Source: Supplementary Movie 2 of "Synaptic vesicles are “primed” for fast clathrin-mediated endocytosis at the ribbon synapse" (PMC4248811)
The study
The authors isolate retinal bipolar cells from adult transgenic zebrafish, stimulate their ribbon synapses, and use fluorescent reporters to study clathrin during synaptic vesicle fusion and retrieval.

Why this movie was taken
It follows clathrin near the surface membrane of one living synaptic terminal given a depolarizing stimulus (3 s in the matching figure) by a jet of high-potassium solution. It is a TIRF movie, so only fluorophores within roughly 50 nm of the membrane against the coverslip (the "footprint") are seen. Red: ribeye-mCherry, marking synaptic ribbons, which hold vesicles near active zones. Green: relative change in clathrin light chain a-EGFP fluorescence, not raw brightness; black is ΔF/F = 0 and saturation is ΔF/F = 0.6, so decreases are not displayed. Single panel, same footprint as Movie 1. Movie 1 was acquired at 20 Hz, averaged in pairs, played at 2× real time, with a white square at top left marking the stimulus; whether all this applies here is not stated. No scale given.

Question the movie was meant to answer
Does the clathrin signal at the membrane change with stimulation, and if so when, and where relative to the ribbons?

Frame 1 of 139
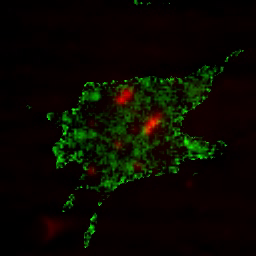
A retinal bipolar cell terminal sits pressed against glass, and TIRF reports only the molecules in and just beneath the membrane there. Its ribbons tether glutamate-filled vesicles beside clusters of calcium channels. In bipolar cells, depolarization opens these L-type channels, and the calcium that enters fuses vesicles within milliseconds to seconds. The added membrane must then be retrieved, and clathrin, a coat built from heavy- and light-chain triskelia, is one candidate for that job. The high-potassium puff tests whether clathrin gathers at the membrane after fusion, and whether it does so at ribbons or elsewhere.

The terminal is probably still at rest, since no stimulus mark is visible, although this movie may not carry one. Ribeye marks two prominent ribbons, one of them elongated, and several fainter spots that may be smaller or farther from the glass. Clathrin already reads above its reference level over roughly 70% of the footprint and its thin processes, with no concentration at ribbons. This is not a map of resting coats. An excess this widespread before any stimulus probably means that the reporter is still little bleached, or lies slightly closer to the glass, compared with the period used as the reference. The speckled rim and processes are least reliable, because dim baseline fluorescence there inflates the ratio. A real response should be local and strong, not another diffuse excess like this one.

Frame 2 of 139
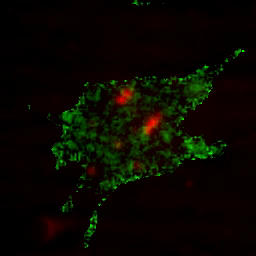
The terminal shows no organised clathrin response yet, and it is probably still unstimulated. The clathrin signal falls over most of the footprint, with about a sixth of the total displayed ΔF/F gone in one frame, so the early excess is fading together and not only reshuffling. Shared loss of this kind is more like reporter bleaching or a small change in membrane-to-glass distance than coats leaving particular sites. Local differences ride on top: a patch near one corner of the footprint, beyond the upper ribbon, has faded, and the small central ribbon overlaps slightly more signal. In other cells, a clathrin-coated pit typically takes 30–60 s to complete [PMC2731173], so patches that come and go between neighbouring frames are more likely noise plus diffusing or briefly visiting clathrin than new coats.

The two broad lobes at one end of the terminal stay positive in both frames. The ribeye picture is a still reference laid under the clathrin signal, so it locates the ribbons but cannot show whether they move. The upper one looks like two abutting spots, so it may be a pair of ribbons rather than one.

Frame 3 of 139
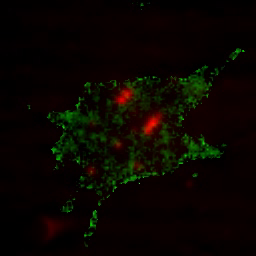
The terminal still shows no clathrin recruitment, and it continues to lose clathrin signal across the footprint: displayed ΔF/F drops by nearly a third in this frame. The signal that touched the lower end of the elongated ribbon has largely gone, and the overlap at the small central ribbon has halved. Those contacts were therefore brief, and they faded along with everything else, which fits a shared decline plus noise or passing clathrin better than coats starting to form at ribbons. Because decreases below the reference are hidden, the movie cannot show how far the signal falls once it crosses that level.

The two lobes remain positive for a third frame, although the one nearer the lower edge is weaker. They may differ from the rest of the footprint in clathrin content or in closeness of the membrane to the glass; this reporter alone cannot separate the two. The terminal is probably still at rest.

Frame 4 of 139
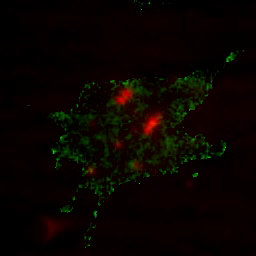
The terminal still recruits no clathrin, and it is probably still at rest. The shared decline continues, with only about 40% of the footprint now above the reference, against about 70% at the start. The lobe nearer the lower edge, positive for three frames, has lost much of its clathrin ΔF/F and broken into scattered patches, while the other lobe is dimmer but still positive. Neither lobe was therefore building up coats, and their fading belongs to the footprint-wide loss, probably bleaching or a small change in membrane-to-glass distance.

At the ribbons, contacts keep trading places: the small central ribbon has lost half of its remaining overlap, while the one near the lower left edge of the footprint now carries some. A patch beside the ribbon near the lower margin could be a small clathrin structure near an active zone, but its strength is within the background flicker, so it would have to persist or grow to count as recruitment.

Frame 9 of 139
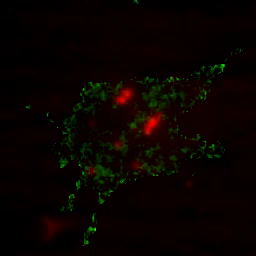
The terminal still mounts no clathrin response and probably remains at rest. Its clathrin ΔF/F thins until about frames 7–8, when only about a quarter of the footprint is still above the reference, and then edges up slightly in the last frame. Both broad lobes lost most of their interior signal within the first couple of frames. A loss shared by ribbons, lobes and open membrane is most simply bleaching of the clathrin reporter, or a small change in membrane-to-glass distance; a general departure of clathrin from the membrane is less likely without a stimulus. In the raw-intensity recording of the same footprint, brightness also falls across the whole terminal here, and the fall is already slowing.

The patch I flagged beside the ribbon near the lower margin failed its test, fading almost at once, so it was not a growing coat. A broader patch beside the lower-left ribbon has now strengthened over the last two frames, and others lie near the elongated ribbon. These patches are no stronger than the earlier flicker and also occur away from ribbons, so they show no ribbon preference.

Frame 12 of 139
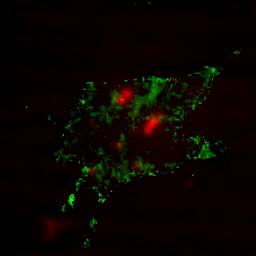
The terminal now shows its first clathrin rises that build over several frames instead of flickering, but they are local. Between the two prominent ribbons, clathrin ΔF/F strengthens frame by frame and draws together into a band reaching the upper margin. It lies mostly on membrane away from ribbons, touching neither strongly. A second cluster grows just as strongly beside the lower-margin ribbon, with some overlap on it. The lobe nearer the lower edge also regains a compact patch, while the membrane below the elongated ribbon falls to baseline or lower.

Opposite changes in neighbouring regions do not look like a terminal-wide response to calcium entry, and no stimulus mark is visible, so the terminal is probably still at rest. The raw-intensity recording of this footprint stays flat overall here, which supports redistribution over a general gain. The clusters could be clathrin on mobile endosomes or a spontaneous gathering of coats; a slight tilt or ripple of the membrane toward the glass would look the same.

The patch beside the lower-left ribbon has broken up, so it was not a growing coat. A small overlap at the upper ribbon remains within the flicker.

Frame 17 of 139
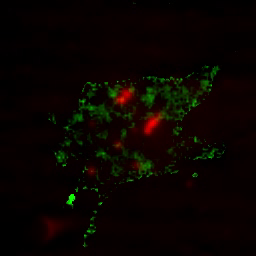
The terminal redistributes clathrin signal rather than gaining it throughout the footprint, so it is probably still unstimulated. The band I described between the two prominent ribbons did not keep building: it withdrew from the upper margin, extended briefly toward the gap between the ribbons, then broke up, leaving one compact patch. A growing field of coats should have held its place and strengthened, so mobile clathrin-bearing membrane or a passing ripple of the footprint now fits better.

Meanwhile, the membrane toward the upper lobe gains a diffuse, weak positive ΔF/F, while the patch in the lower lobe peaks early and shrinks. This trade again suggests shifting baseline or membrane-to-glass distance.

Beside the lower-margin ribbon, a clathrin patch has strengthened and stayed put for about three frames. It is the best candidate yet for recruitment near a ribbon, but similar patches lie away from ribbons. A persistent, brightening spot in a process could be a clathrin-bearing endosome, though low baseline there exaggerates ΔF/F.

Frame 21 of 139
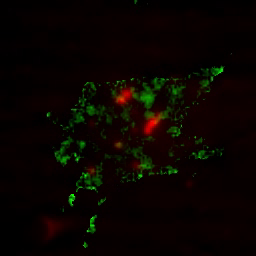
The terminal now holds clathrin signal at a few fixed places while losing it from others, so this is still local rearrangement and not a footprint-wide response. The compact patch left between the two prominent ribbons has strengthened and widened in place over all five frames. A smaller patch has appeared against the upper end of the elongated ribbon and stayed for four. Regrowth in place weakens my earlier reading of a mobile structure or passing ripple, and makes a growing cluster of coats, or a clathrin-bearing endosome settling near the membrane, more plausible.

The larger patch lies between ribbons, but clathrin overlap at the small central ribbon also rises in the last frame, so no site is clearly preferred. Meanwhile the diffuse signal toward the upper lobe and the patch left of the upper ribbon fade, while the membrane below the lower-left ribbon gains. Such trading argues against terminal-wide calcium-driven recruitment; with no stimulus mark, the terminal is probably still at rest. The spot in the process has dimmed, so its brightening was transient.

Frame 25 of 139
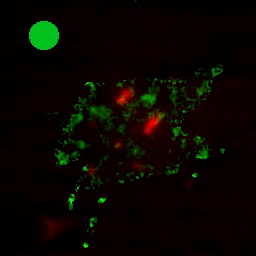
The terminal is probably only now being depolarized: a mark, most likely this movie's version of the stimulus square, appears in the last frame. That makes the preceding frames a resting baseline and confirms that the clathrin changes so far were spontaneous. High potassium should open the L-type channels and start vesicle fusion almost at once, but clathrin ΔF/F shows no step with the mark, and no ribbon gains a new concentration. One frame is too short to rule out recruitment.

Clathrin patches continue to trade places. Signal below and to the left of the upper ribbon merged into a broader patch before the mark, so stimulation did not cause it. Signal beside the lower-margin ribbon and below the lower-left one faded. The patch between the prominent ribbons persists but has shrunk, which weakens my reading of a growing coat cluster; a lingering clathrin-bearing endosome or membrane closer to the glass fits as well. A real response must now outgrow or outlast this range.

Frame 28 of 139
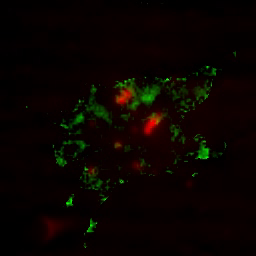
The terminal has probably just finished its depolarizing stimulus: the mark persists for three frames and is gone in the last. If it spans the full 3 s puff, frames are about 1 s apart; the stated acquisition rate of the matching raw recording would instead make them about 0.2 s apart, so the clock is unsettled. Either way, the resting patches that lasted several frames were brief beside the 30–60 s usual for a coated pit in other cells [PMC2731173].

Calcium entry and vesicle fusion would be expected during the puff, yet clathrin ΔF/F does not rise across the footprint. Signal thins between the small central and lower-margin ribbons and along the lower edge, so any footprint-wide recruitment must lag the stimulus or be small. Clathrin does build along the side and top of the upper ribbon, reaching the ribbon itself only in the last frame, while the neighbouring patch between the prominent ribbons widens toward it. This could be coats starting on newly added membrane beside an active zone, but that patch predates the puff and has regrown before. Signal also gains around the lower-left ribbon and in the lower lobe, away from ribbons, so persistence must decide.

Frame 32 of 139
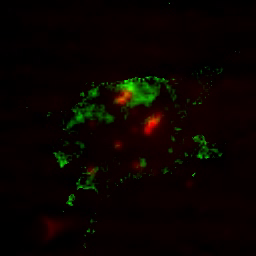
The terminal now gathers clathrin on the membrane around the upper ribbon, in the largest sustained local rise so far, and it builds after the puff has ended. Clathrin ΔF/F strengthens frame by frame at the ribbon's upper edge, spreads over the ribbon itself, and fuses with the older patch between the prominent ribbons into one field reaching the margin. This timing and persistence favour coats assembling on recently fused vesicle membrane, a few frames behind calcium entry. Part of the field predates the puff, however, and the membrane moving locally toward the glass could add to it.

A smaller patch has also sharpened and held beside the lower-margin ribbon. Recruitment is not uniform: the elongated ribbon loses more than half of its upper-end overlap, the small central one loses overlap too, and the upper lobe fades, as does the signal in a process. The patch to the left of the upper ribbon broadens away from any bright ribbon, so an exclusive link to ribbons is unsupported.

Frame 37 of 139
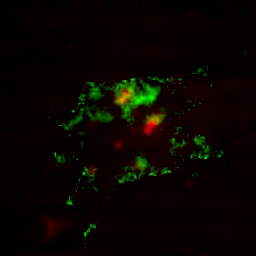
The terminal now accumulates clathrin at three ribbons at once, several frames after the puff, which strengthens the case for a delayed response to vesicle fusion. Over the upper ribbon, clathrin ΔF/F spreads from its edge across most of the ribeye signal. The upper half of the elongated ribbon, which had just lost signal, now steadily gains overlap to well above its resting level, and the patch beside the lower-margin ribbon enlarges in place. Because these sites grow together and hold position, coats probably assembling on newly added membrane near active zones fit better than passing noise.

The response is uneven: the small central ribbon loses its faint overlap, and half the elongated ribbon stays at baseline or below. These sites may have released less, or retrieve membrane differently.

The large field between the ribbons weakens at the margin but brightens nearer the elongated ribbon, so clathrin is rearranging there. Gain along the lower edge is less certain, since ΔF/F is noisy there. Patches left of the upper ribbon and below the lower-left one thin, arguing against a uniform approach of the membrane to the glass.

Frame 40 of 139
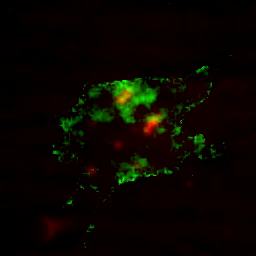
The terminal keeps its clathrin response going about a dozen frames after the puff, and the signal now spreads outward from ribbon sites more than it intensifies on them. Around the upper ribbon, clathrin ΔF/F fills the membrane up to the margin and a tongue lengthens frame by frame toward the terminal's centre, while the older field between the prominent ribbons dims slightly. At the lower-margin ribbon, the compact patch weakens as signal fills in between it and the lower edge. Coats probably form on vesicle membrane and cargo that have moved away from the active zones, although clathrin shifting sideways or the edge settling closer to the glass could look similar.

The elongated ribbon keeps its upper-half overlap and gains a small flanking patch in the last two frames, too brief to judge. The lower-left ribbon loses most of its contact and the small central ribbon gains none, so recruitment remains site-specific. The patch left of the upper ribbon persists, so its earlier thinning did not continue.

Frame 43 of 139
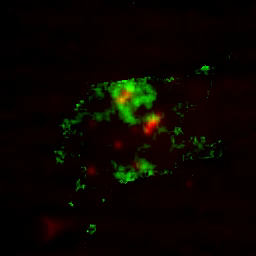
The terminal now concentrates its clathrin around two ribbon neighbourhoods while losing it elsewhere, which makes a uniform approach of the membrane to the glass less likely. Displayed clathrin summed over the footprint peaks at frame 41 and then eases, but around the upper ribbon it keeps gaining. Clathrin ΔF/F brightens above the ribeye signal, and the tongue below it thickens, mostly early in the interval, and reaches almost to the elongated ribbon. The tongue lies beside a spot that is dim in clathrin at rest in the raw recording, so the ratio exaggerates its strength there.

Beside the lower-margin ribbon, the patch I saw weakening regrows and widens along one flank, so that dip was transient; overlap with the ribbon itself stays slight. The tongue and this flanking patch favour coats forming on membrane next to active zones, perhaps where vesicle proteins have spread after fusion, though shape alone cannot show cargo moving.

The elongated ribbon keeps most of its upper-half overlap, but its small flanking patch fades, so that was not sustained recruitment. The small central ribbon still gains none. The patch left of the upper ribbon thins again, and signal in the lower lobe breaks up.

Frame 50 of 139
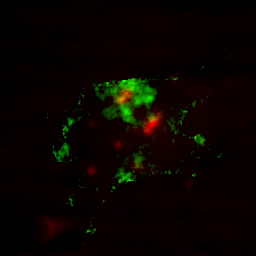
The terminal's clathrin response reaches its strongest level near frame 45, about 18 frames after the puff, and then begins to end at some sites while holding at others. Clathrin over the lower half of the upper ribbon peaks first, in frames 44–45, and then eases. At the lower-margin ribbon, clathrin ΔF/F fills in across the flank and ribbon, then shrinks steadily to two remnants, one at the ribbon and one near the lower edge. The elongated ribbon also loses about half of its upper-half overlap. Coats probably pinch off and leave the thin TIRF layer, or disassemble so that clathrin diffuses away; the movie cannot separate these, and bleaching or local lifting of the membrane could contribute.

Around the upper ribbon the field persists. Its tongue reaches the elongated ribbon, then thins there as a compact spot brightens midway and a dimmer patch grows alongside over the last four frames. Clathrin is therefore probably still being recruited or rearranged beside this ribbon, so retrieval is not synchronised across the terminal. Compact patches also strengthen in the two side regions of the footprint, away from bright ribbons, but remain within the resting range.

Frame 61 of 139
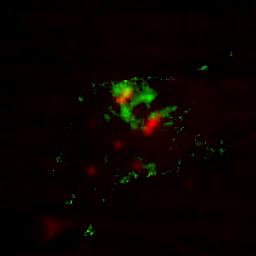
The terminal is narrowing its clathrin response to the membrane around its two prominent ribbons, some 30 frames after the puff. The left flank of the upper-ribbon field retreats, and the dim patch beside the tongue fades steadily, so its earlier growth was not lasting recruitment. Clathrin overlap also shifts from the lower to the upper part of that ribbon, suggesting turnover within a persistent field, with some coats probably leaving or disassembling while others form.

The tongue extends back to the elongated ribbon, curving round a gap that stays at or below baseline. After a low in frames 51–56, the elongated ribbon regains clathrin at its upper end, back to roughly its level soon after the puff. A strip of clathrin then grows outward from that end over the last four frames. Regrowth at a site that had faded cannot be bleaching, so it may be a late wave of coats, though still brief.

At the lower-margin ribbon, clathrin overlap disappears while a patch remains on its other flank. Signal in both side regions weakens, so those patches were transient.

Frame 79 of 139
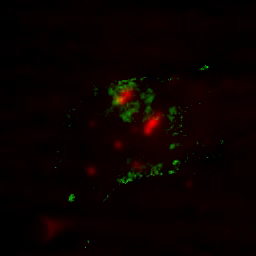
The terminal now shows less clathrin above its resting level around both prominent ribbons, about 50 frames after the puff, and the elongated ribbon drops out before the upper one. The elongated ribbon loses most of its upper-end overlap by about halfway through the interval. The strip beyond it detaches and breaks into a small flanking patch, so it was not the start of a lasting late wave. The tongue also withdraws, opening the ring around the gap, although a thin link later forms to that ribbon's upper end.

Around the upper ribbon, the clathrin field stays broad until the last few frames, then dims and splits into separate patches, while overlap retreats to the ribbon's lower end. Coats may be budding inward or uncoating, but in the raw-intensity recording the rest of the footprint has by now fallen about 30% below its resting level, by a steady decline that began before the puff and is probably mostly bleaching. Much of this fading could be that shared loss, and clathrin still above its old baseline remains well above its surroundings. Changes of shape, such as the shift of overlap, are better evidence of turnover.

The lower-margin ribbon briefly regains overlap and loses it again, so clathrin's earlier disappearance there was not final. Signal along the nearby edge persists but is noisy.

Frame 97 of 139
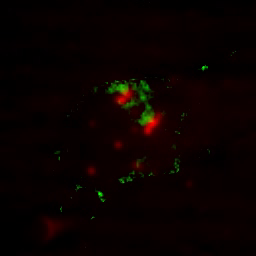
The terminal is still turning clathrin over around its two prominent ribbons about 70 frames after the puff. The tongue rejoins the elongated ribbon early and rebuilds the ring, then its side of the ring withdraws in the last six frames or so. Clathrin on the flank of the elongated ribbon facing the upper one brightens to a peak near frame 83, fades almost completely by about frame 88, and then builds again until it begins to overlap the ribbon.

At the upper ribbon, overlap leaves the lower end, the upper-left flank brightens and then eases, and overlap ends up at the upper end. Regrowth beside sites that lose signal cannot be bleaching, and it runs against a footprint that is dimming as a whole. Fresh coats are probably forming near active zones as others leave or uncoat, although clathrin shifting sideways or lingering endosomes could contribute.

The lower-margin ribbon regains a small patch that lasts about a dozen frames, while the patch outside the elongated ribbon disappears. Late clathrin above the resting level is therefore increasingly confined to the membrane around and between ribbons, apart from the noisy edges.

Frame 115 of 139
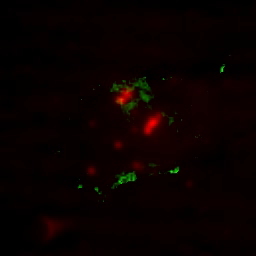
The elongated ribbon's clathrin drops below the display's resting level while the upper ribbon keeps some above it, nearly 90 frames after the puff. The patch on the elongated ribbon's upper flank thins progressively, loses its link to the upper-ribbon field about halfway through, and is gone by the end, so the overlap building there last time was a passing episode. Coats could be budding inward or uncoating without replacement, or clathrin could have slid sideways. In the raw recording, however, most of the footprint is by now nearly half dimmer than at rest, whereas this ribbon's upper end is only about a fifth dimmer. The blank display here therefore does not show that clathrin has been cleared; bleaching has pushed the baseline out of view.

The upper ribbon keeps a field that is dimmer at the end. Its lower side empties and then refills in the last frames, with overlap returning at the ribbon's lower end as the upper-left flank dims. Clathrin is therefore still turning over or redistributing there, unless the membrane is tilting slightly against the glass.

The lower-margin ribbon loses its small patch early. Signal strengthens along the nearby edge, but ΔF/F is unreliable there, so it is weak evidence for new recruitment.

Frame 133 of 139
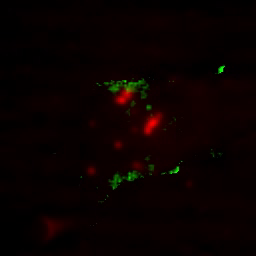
The terminal now shows clathrin above its resting level mainly on the side of the upper ribbon facing the margin, about 105 frames after the puff. Overlap at the ribbon's lower end disappears within the first few frames, so the refilling I noted there was transient. Below the ribbon, clathrin dwindles to specks, and the field's other flank breaks into separate patches. Coats may be budding inward or uncoating without fresh fusion to replace them, but the whole footprint has dimmed to about half its resting brightness in the raw recording, so the shrinking field cannot by itself show faster clearance.

One compact clathrin spot sharpens and holds its place between the prominent ribbons for about nine frames, against that falling background, and could be a lingering coat cluster or endosome. The elongated ribbon stays at or below the display's baseline, which hides whether any clathrin remains there.

Clathrin still overlaps the upper ribbon's upper end, but much of what remains hugs the margin, as the persistent signal does at the opposite edge. Slight spreading or settling of the terminal's edges on the glass could sustain both, so they are weaker evidence for ongoing retrieval. A patch beside the lower-margin ribbon is too new to judge.

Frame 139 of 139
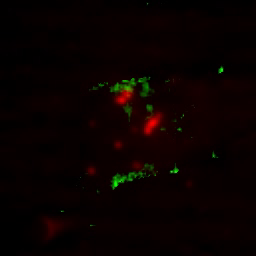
The terminal ends the movie with a small, local clathrin signal that is still changing about 110 frames after the puff, rather than returning cleanly to rest. Clathrin below the upper ribbon, which I had described as dwindling, regrows into a small patch that holds for the last five frames or so, and the field's separate flank also thickens. Both gains are modest, within the resting range, so they could be late coats, lingering endosomes or baseline wander. The compact spot between the prominent ribbons stays fixed and brightens slightly, favouring a stable structure over noise, while the elongated ribbon gains only faint contact at its upper end.

The patch beside the lower-margin ribbon persists and broadens in the last two frames, but the brightening edge below suggests that membrane settling may contribute.

Overall, strong clathrin signal rose after the stimulus, beside and partly over certain ribbons. That fits delayed retrieval near active zones, although this movie shows neither fusion nor vesicle uptake directly. The later decline is harder to read, because the whole footprint lost nearly half of its brightness, at a pace already under way before the puff; the display cannot separate that from coats leaving.

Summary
At a ribbon synapse, depolarization opens calcium channels and vesicles fuse beside the ribbons. The terminal must then retrieve the added membrane, and clathrin coats are one candidate route. Before the stimulus mark, clathrin signal first fell across the whole footprint (frames 1–8), probably from bleaching, and then fluctuated in scattered patches. One patch between the two prominent ribbons gathered by frame 12 and regrew by frame 21. The mark appeared in frames 25–27; if it spans 3 s, frames are about 1 s apart, but the stated rate of the matching raw recording would give about 0.2 s.

Clathrin showed no footprint-wide jump during the puff. It began building beside the upper ribbon, merged with the earlier patch by frame 32, and involved three ribbon neighbourhoods by frame 37. Strong clathrin signal peaked near frame 45, at about four times the area seen in frames 9–24. The lower-margin and elongated ribbons had lost signal by frame 50, but the elongated one regained it by frame 60, and clathrin then came and went around the prominent ribbons until about frame 97. Smaller patches remained at frame 139. This fits coats forming on added membrane, but neither fusion nor vesicle uptake was visible, and the late fading is mixed with bleaching.

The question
The movie answers it partly. Clathrin signal changes around stimulation: it rises locally, starting in frames 25–28, is clear by frames 32–37, and outlasts the puff by tens of frames. Most of the gain lies beside the upper ribbon and between the prominent ribbons, with partial overlap on ribbons (frames 37, 45 and 61). The small central ribbon gains none, and the lower-left one shows no more than it did at rest. In a companion movie of another terminal, the vesicle-fusion reporter sypHy jumps by about the end of the stimulus mark, so the clathrin gain here appears to lag fusion. In zebrafish bipolar terminals, released vesicle protein leaves active zones mainly by diffusion [PMC6598641], which would suit retrieval beginning beside ribbons.

When the response ends is not answered. In the raw recording of this footprint, most of the membrane loses nearly half of its clathrin fluorescence by the end, and that decline was under way before the puff. Relative to the rest of the footprint, the upper-ribbon region stays enriched to the end. The display, which hides anything below the resting level, therefore makes the response look shorter than it may be, although uneven bleaching or tilt could also leave this region brighter.

Causation is less secure. The main field grew partly from a patch present before the puff (frames 12 and 21), and this is one terminal without an unstimulated control. Membrane-to-glass movement and the uncertain frame interval also limit the conclusion, and the ribbon picture is a still reference, so ribbon movement cannot be checked.

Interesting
1. Ribbons differ. The upper ribbon keeps clathrin above its resting level to the end, while the small central one gains none, even in the raw recording. Neighbouring active zones may release or retrieve different amounts; dim ribbons may also sit farther from the glass. The difference is clear here, its cause uncertain. Imaging calcium and a pH-sensitive vesicle reporter at each ribbon, over repeated puffs, would test this.

2. The strongest response includes a site already active at rest. It could be a standing endocytic zone or endosome that receives membrane after fusion, or a coincidence. Confidence is low to moderate. Marking AP2, dynamin and endosomes before and after stimulation, with unstimulated controls, would distinguish these.

3. Clathrin surrounds a gap between the prominent ribbons (frame 61), and the ring later opens and rebuilds. In the raw recording the gap is not dim at rest and sits only slightly below its resting level at frame 61, so it probably reflects less gain than its surroundings and not a hole in the membrane. A truly dim spot lies beside the tongue of clathrin next to it, where the membrane may fold away from the glass and where ΔF/F exaggerates gains. Confidence is low. Signed, bleach-corrected ΔF/F with a membrane marker in TIRF, followed by electron microscopy of the same terminal, could decide.

